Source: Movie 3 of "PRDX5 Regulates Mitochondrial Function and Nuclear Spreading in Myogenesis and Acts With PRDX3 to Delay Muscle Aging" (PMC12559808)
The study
The authors isolate primary myoblasts from normal mice and from mice lacking peroxiredoxins, let them differentiate into multinucleated myotubes in culture, and test what PRDX5 does for mitochondria and nuclei in muscle cells.

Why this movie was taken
It compares differentiating cells of two genotypes at super-resolution (live imaging, Zeiss Elyra 7 Lattice SIM). Left panel: wild type (WT; mt-GFP). Right panel: Prdx5 knockout (Prdx5-/-; mt-GFP). Green is GFP in the mitochondrial matrix; red is mCherry-tagged Map7, transfected to label microtubules; blue is Hoechst, labelling nuclei. The caption gives 340 min in total; a small clock in the right panel reads 0 min in the first frame and 310 min in the last usable one. The hour of differentiation at which filming began is not stated. Scale bar 5 µm.

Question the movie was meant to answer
How are nuclei, mitochondria and microtubules arranged in differentiating muscle cells over time, and does this differ between cells with and without PRDX5?

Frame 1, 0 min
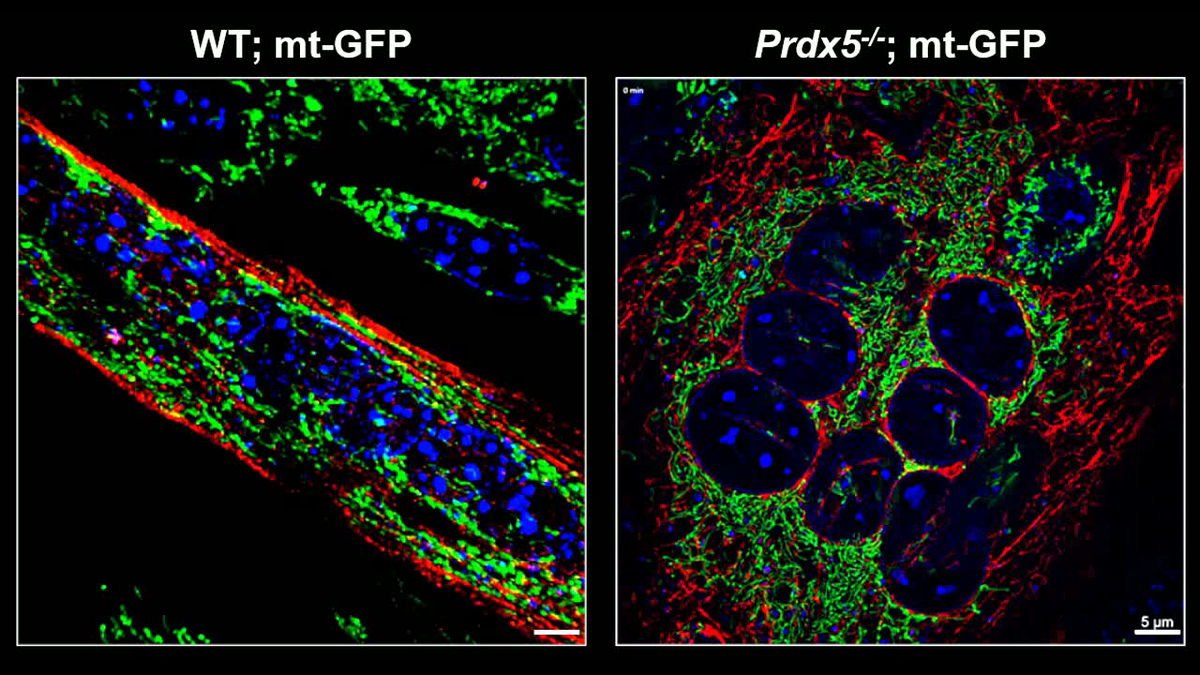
These are multinucleated muscle cells, built by myoblast fusion, that must distribute many nuclei and mitochondria through one shared cytoplasm. In differentiating muscle, microtubule nucleation is known to move from the centrosome to the nuclear envelope. Map7 helps recruit kinesin-1 to microtubules, and this pair drives nuclei apart along the myotube, while mitochondria also travel on microtubules. PRDX5 removes peroxides, largely in mitochondria, so the comparison asks whether losing it disturbs this layout.

The wild-type myotube is already elongated and polarised: Map7-labelled microtubules run as parallel bundles along its edges, short mitochondria line up between them, and nuclei, marked by Hoechst-bright chromocentres, follow one another along the axis, some crowded enough that their borders are hard to separate.

The knockout cell instead holds about seven or eight rounded nuclei in a tight cluster. Map7 rims several of them, consistent with envelope-associated microtubules, so that association does not appear to be lost. Its mitochondria form a dense, threadlike mesh around and between the nuclei, and the microtubules farther out are less uniformly aligned.

The clustering could reflect failed nuclear spreading, but an earlier stage, a flatter cell or a different optical plane could also contribute; one cell per genotype cannot decide.

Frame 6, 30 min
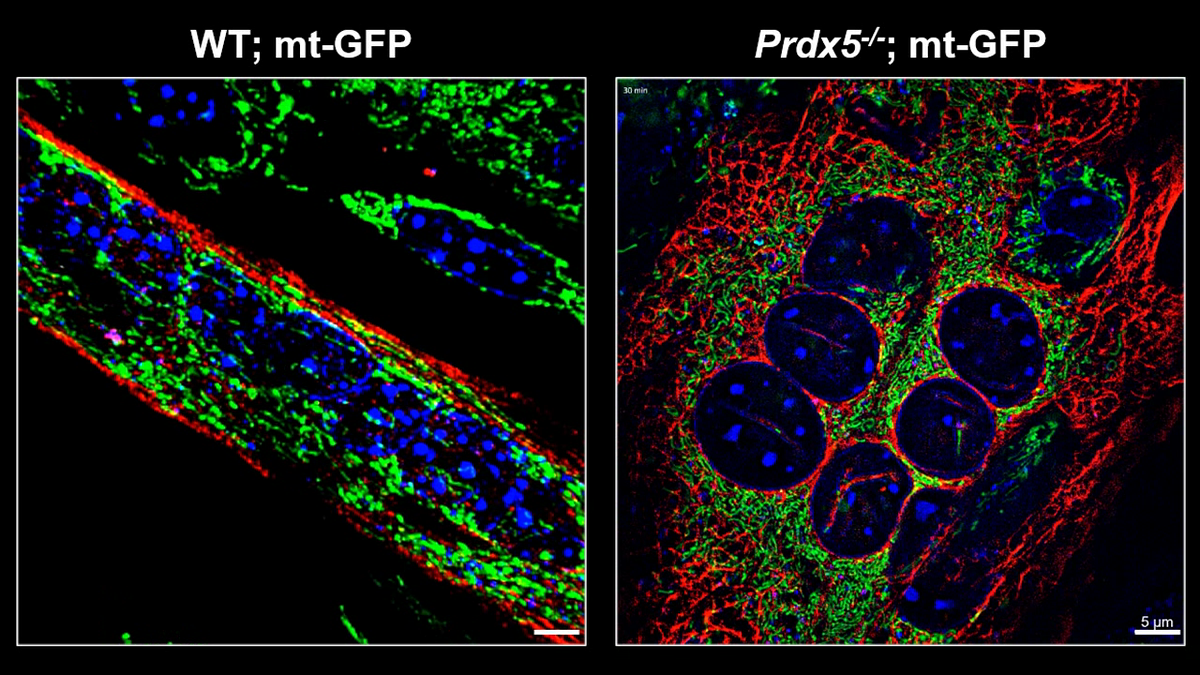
Over this half hour the knockout nuclei stay together as a unit. The cluster shifts only a micrometre or two and its spacing hardly changes, so microtubule motors are not visibly pulling it apart. Microtubules still cup the envelopes, and Map7 now outlines the uppermost nucleus more fully, but the brighter Map7 network could partly reflect a changed focal plane.

Map7-positive lines, some with mitochondria alongside, now cross several nuclear profiles more clearly, and some were already there at 0 min. They are probably microtubules pressing grooves or folds into the envelope, although filaments running just above or below the nuclei would look similar. The mitochondrial mesh persists, so its strands have not visibly collapsed or fragmented.

In the wild-type myotube, the rear nuclei have begun to slide back along the axis. The rearmost ones that can be traced retreat about 4 µm, leaving a curtain of mitochondria ahead of them, and a smooth-bordered nucleus farther forward slips back about 2 µm. The crowded nuclei at the front move less than a micrometre and a bright spot near the opposite edge stays fixed, so stage drift is not the cause. Spreading has therefore probably begun, at one end of the file.

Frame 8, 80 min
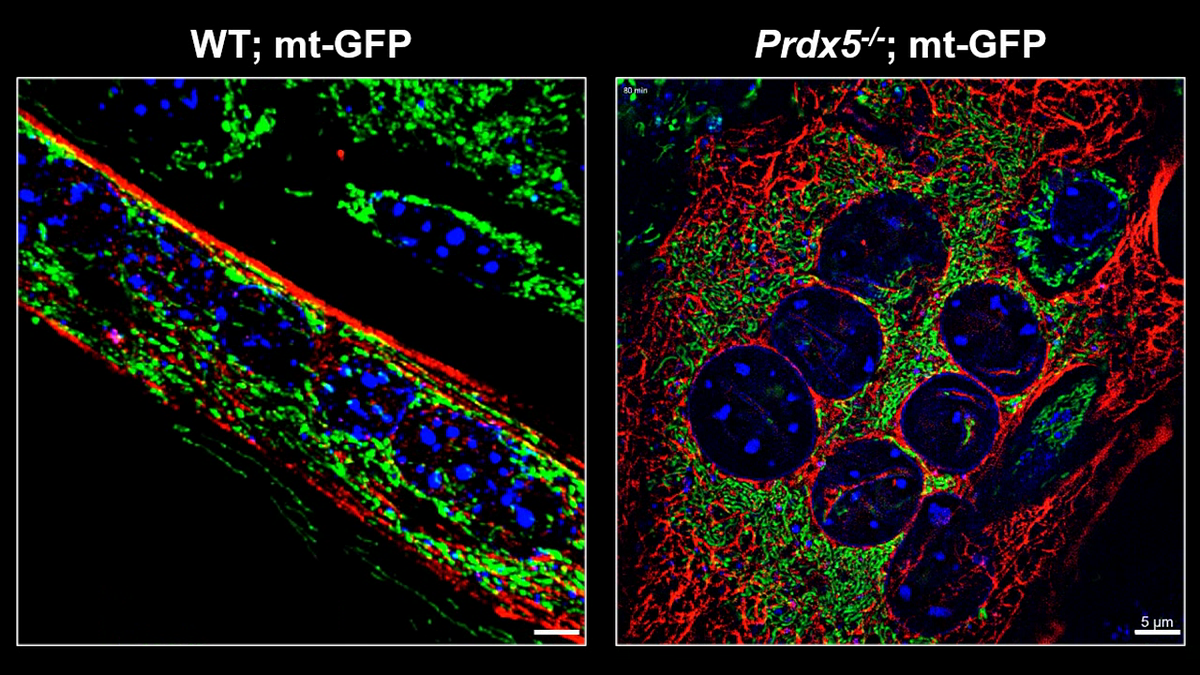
The wild-type myotube now opens a gap within its crowded file. The smooth-bordered nucleus retreats about 6 µm along the axis, apparently with the nuclei behind it, while the crowded nuclei ahead and the bright spot on the myotube's other side stay put. Mitochondria and Map7 signal fill the 2–3 µm gap this leaves. Kinesin-1 and Map7 sliding nuclei along microtubules could do this, although a changed focal plane could contribute. Map7 along one edge has tightened from a frayed band into a straight, continuous bundle, probably by microtubule bundling or cell tension.

The knockout nuclei stay clustered, with shifts of only about 1–2 µm. The uppermost one is now indented on its lower side, suggesting mechanical load from its surroundings. The lines across the nuclei differ in stability. Those in the small nucleus beside the largest are rearranged, but the line across the largest tilts as its chromocentres rotate, and a mitochondria-bearing strand in another nucleus persists. A line that turns with its nucleus suggests microtubules attached to the envelope or lying in a groove. The mitochondrial mesh persists, while peripheral microtubules remodel around a newly visible concave margin.

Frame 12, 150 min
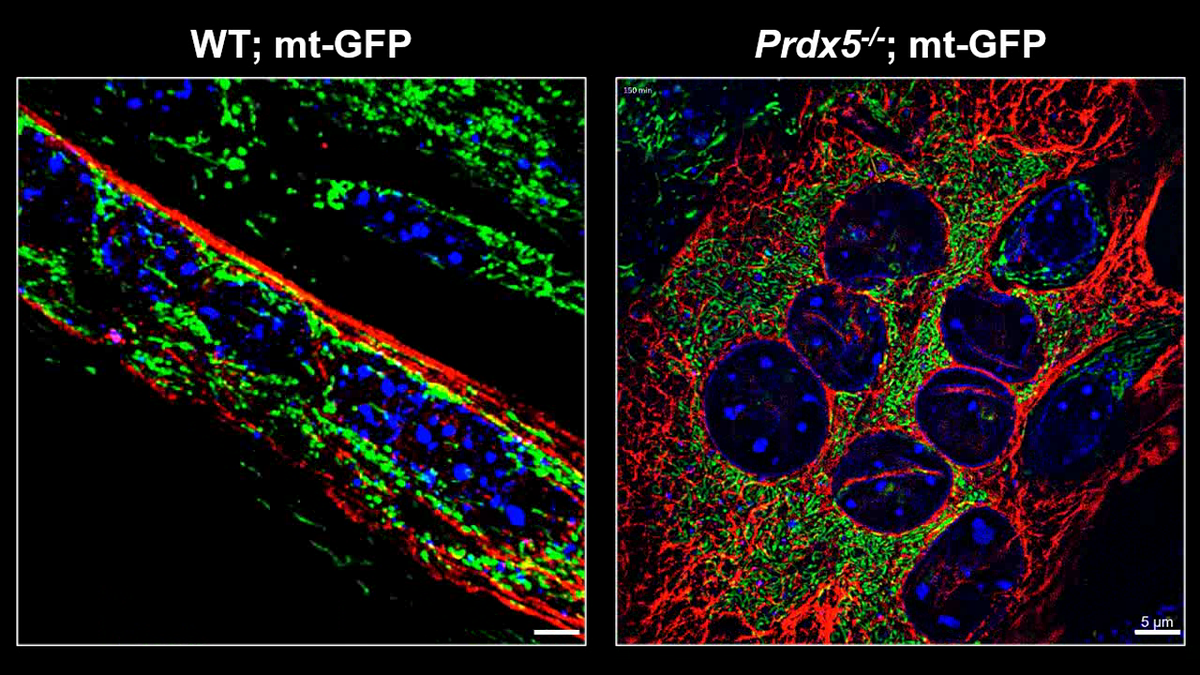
The knockout nuclei are being rotated, nudged and dented inside the shared cytoplasm but still not dispersed: most move about 1–3 µm, and only a small mitochondria-filled gap widens between the two lowest. The uppermost nucleus has largely lost its indentation, while two smaller nuclei, round earlier, now have flattened or concave sides. Reversible denting suggests local forces, probably from microtubules and crowded neighbours, although a focal shift could change profiles.

One Map7 line with mitochondria alongside has stayed with the same nucleus since 80 min and straightened, and the arc across its neighbour also persists. Lines lasting an hour or more favour envelope grooves or attached microtubules. Others are short-lived: the line across the largest nucleus has faded and a mitochondrial tongue across another has shrunk to a spot. At the cell's edge below the cluster, mitochondria thin out as Map7 bundles brighten.

Two nuclei on the cluster's flank lie in areas lacking Map7, so they probably belong to untransfected neighbours, leaving about seven in this syncytium.

The wild-type gap widens modestly, to about 5 µm, and the nuclei behind it retreat 3–4 µm, with a curtain of mitochondria now standing between two of them. The crowded pair ahead stays put beneath the aligned Map7 bundle, so only the rear of the file is moving.

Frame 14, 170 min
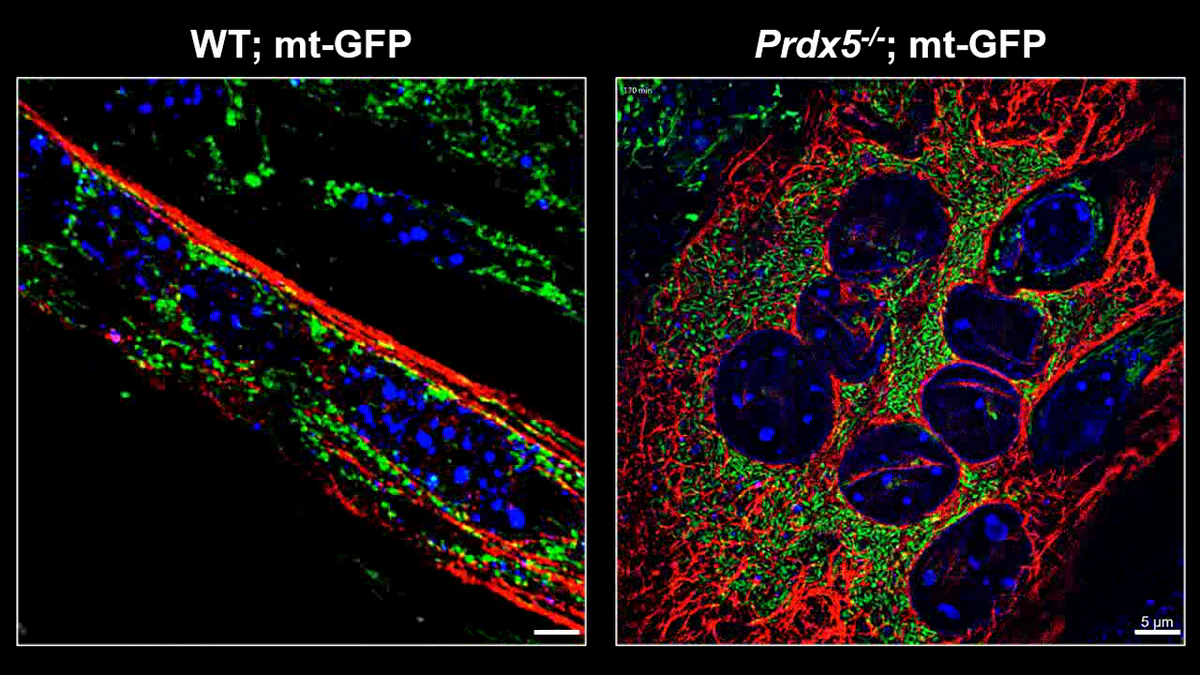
The knockout syncytium moves its nuclei mostly as a group while deforming individual ones more strongly. Most shift about 1 µm together toward the two flanking nuclei, which barely move, supporting their belonging to separate cells. A small nucleus beside the largest deepens its concavity, and another, on the opposite side of the crowd, keeps the angular outline it had already taken on. Deformation in separate parts of the cluster suggests local forces from neighbours and microtubules, although changes in nuclear height could contribute.

Map7 lines travel with two nuclei, including the longer-lived line, which now bends. This favours flexible envelope grooves or attached microtubules over unrelated filaments passing above.

The wild-type myotube keeps pushing its rear nuclei back. The smooth-bordered nucleus retreats about 3 µm and the one behind it about 4 µm, while the crowded pair ahead barely moves, so the gap between them widens to about 9 µm beneath a persistent Map7 bundle. Its mitochondria look sparser, but those of neighbouring cells without Map7 label dim too, so focus or bleaching is likelier than mitochondrial loss.

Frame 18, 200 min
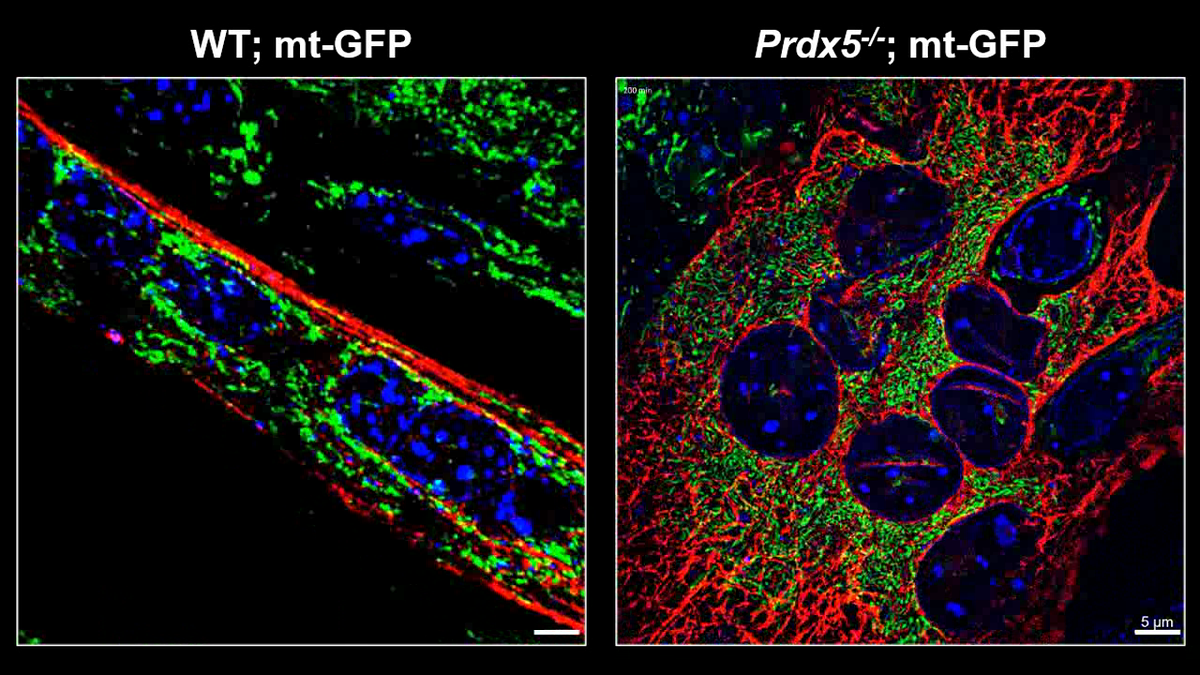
The wild-type myotube keeps spreading its nuclei at the rear. The smooth-bordered nucleus slips back about another 2 µm and the one behind it about 4 µm while the crowded pair ahead stays put, so the gap reaches about 10 µm, and mitochondria again outline the separate nuclei and occupy the gap. Mitochondrial signal returns in neighbouring cells too, so the earlier dimming was probably focal rather than bleaching or organelle loss.

The knockout syncytium still carries its nuclei together, with most drifting only about 1 µm further toward the flanking cells. The forces on them look local. The concave nucleus beside the largest one narrows to a smaller, crescent-like profile, and the uppermost becomes less round. The angular nucleus gains a sharp notch where a Map7-free bulge, apparently of the upper flanking cell, presses in. A slight focal change could exaggerate the narrowing.

The Map7 line that bent at 170 min is straighter and nearly level but remains with its nucleus, as does the arc across the adjoining nucleus. This supports attached microtubules or long-lived, flexible envelope grooves. Farther out, Map7 bundles form a sharper margin above the cluster, consistent with edge remodelling. The mitochondria stay dense around the nuclei but keep withdrawing from the cell's lower edge.

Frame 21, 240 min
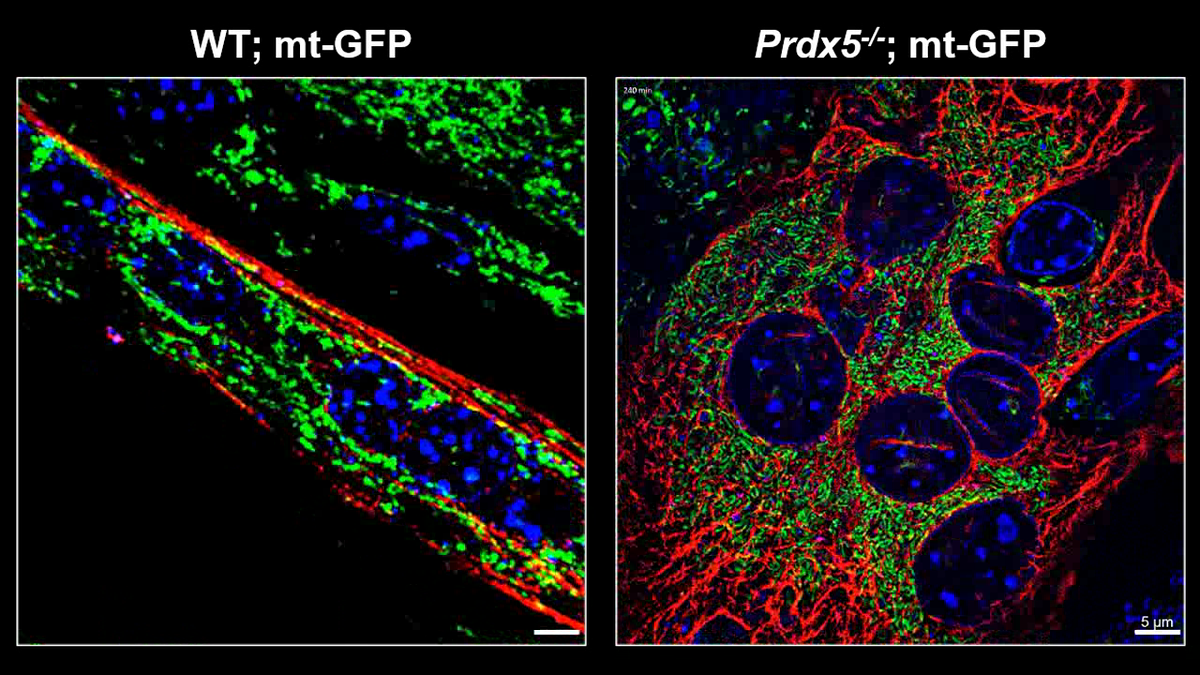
The wild-type myotube goes on spreading its nuclei. The two rear nuclei move about 3–4 µm farther back along the axis, while the closely paired nuclei ahead barely move. The gap therefore widens to about 13 µm, and mitochondria line up through it beneath the straight Map7 bundle. Because two nuclei travel together, shared microtubule transport or local cytoplasmic flow is plausible. The myotube is also slimming: its opposite edge has drawn in past the bright spot, which stays where it was and now lies outside the cell, so it is probably fixed to the substrate. Departing nuclei or rising cell tension could both thin the cell there.

The knockout nuclei still shift only about 1–2 µm, mostly as a group. The angular nucleus loses its notch and becomes oval, showing that its dent was reversible. Its small counterpart beside the largest nucleus narrows to a faint triangle, from compression or from leaving the focal plane. The long-lived Map7 line tilts but stays with its nucleus, while the adjoining arc becomes diagonal, consistent with rotating or flexing attached grooves. Mitochondria remain a dense mesh around the nuclei, but they have now left the cell's lowest edge to the Map7 bundles.

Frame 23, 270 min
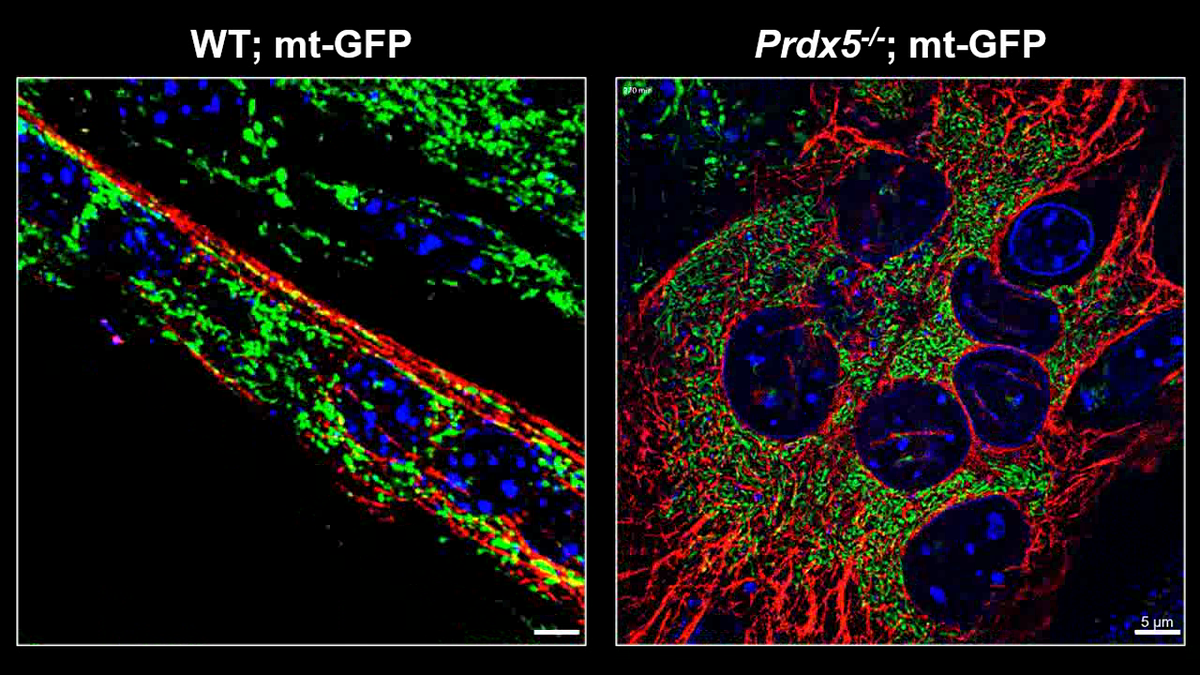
The wild-type myotube now spreads its nuclei in both directions. The nucleus at the rear of the gap moves about 8 µm back and the one behind it about 5 µm, while the spot outside the cell stays put, so the gap widens to about 20 µm and fills with mitochondria. The closely paired nuclei ahead also begin to part: the front partner advances almost 5 µm and mitochondria enter the cleft, while the chromocentres of the rear partner shift about 3 µm forward with little movement of its rear border. Nuclei leaving in opposite directions are not explained by cytoplasm flowing one way and suit forces on individual nuclei, probably from microtubule motors.

The knockout nuclei remain clustered, most moving 1–2 µm or less. The nucleus that had become oval is dented again, now bean-shaped with its hollow facing the upper flanking cell. A recurrent dent there suggests repeated pressure from that neighbour or the microtubules between them. The long-lived Map7 line persists across its nucleus, while the adjoining arc bends again. Mitochondria still pack the spaces between nuclei, but below the cluster coarse Map7 bundles run outward through cytoplasm they have almost left. Tracks there are present without mitochondria spreading along them.

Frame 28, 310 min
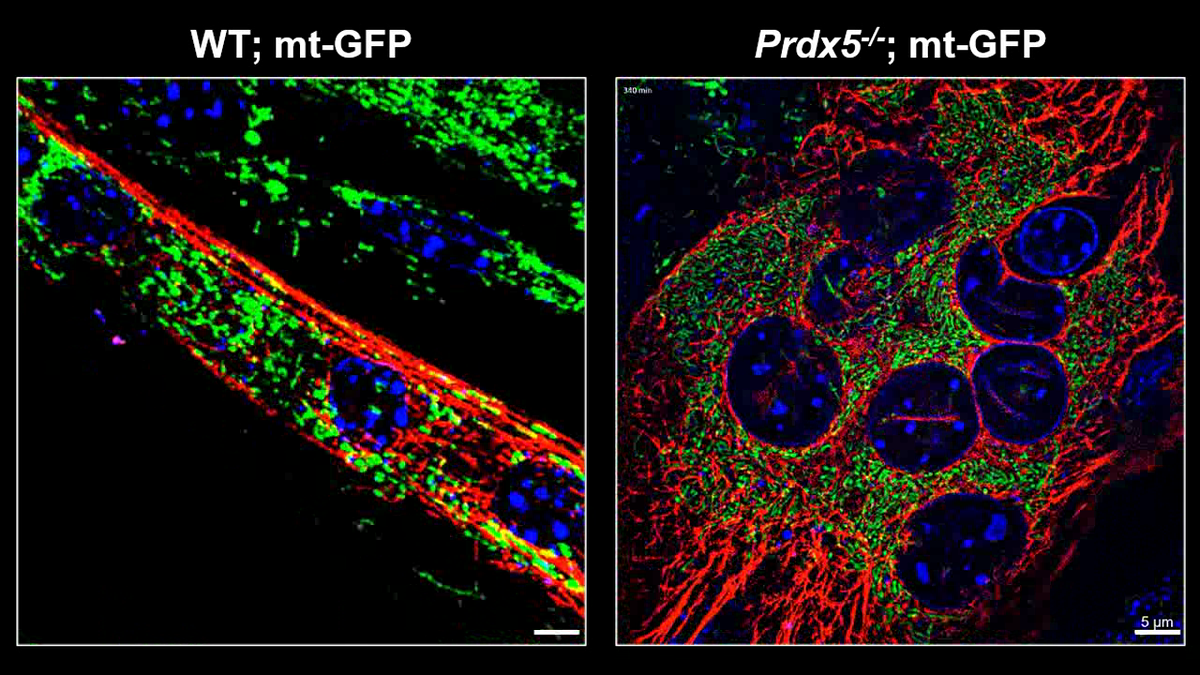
The wild-type myotube completes the separation of its closely paired nuclei. By 340 min on the knockout's clock, the front partner has advanced another 7 µm or so while the rear partner stays within about a micrometre, leaving a Map7-rich stretch between them. Farther back, the nucleus at the rear of the mitochondria-filled gap retreats another 7–8 µm and the gap lengthens to nearly 30 µm. The spot outside the cell stays put. Movement away from a stationary nucleus on both sides is best explained by motors, probably kinesin-1 with Map7, sliding nuclei apart on microtubules, though motors were not imaged.

The knockout nuclei still shift only 1–2 µm and remain clustered. The bean-shaped nucleus gains a sharper notch lined by Map7, facing the flanking cell, consistent with local pressing by microtubules or that cell. The small triangular nucleus reappears as an oval, so its shrinkage was reversible or partly focal. The long-lived Map7 line remains on its nucleus. Mitochondria stay packed around the nuclei and are now absent from the lower periphery, where Map7 bundles persist.

The contrast fits impaired nuclear and mitochondrial spreading without PRDX5, but the cells differ in shape and perhaps stage.

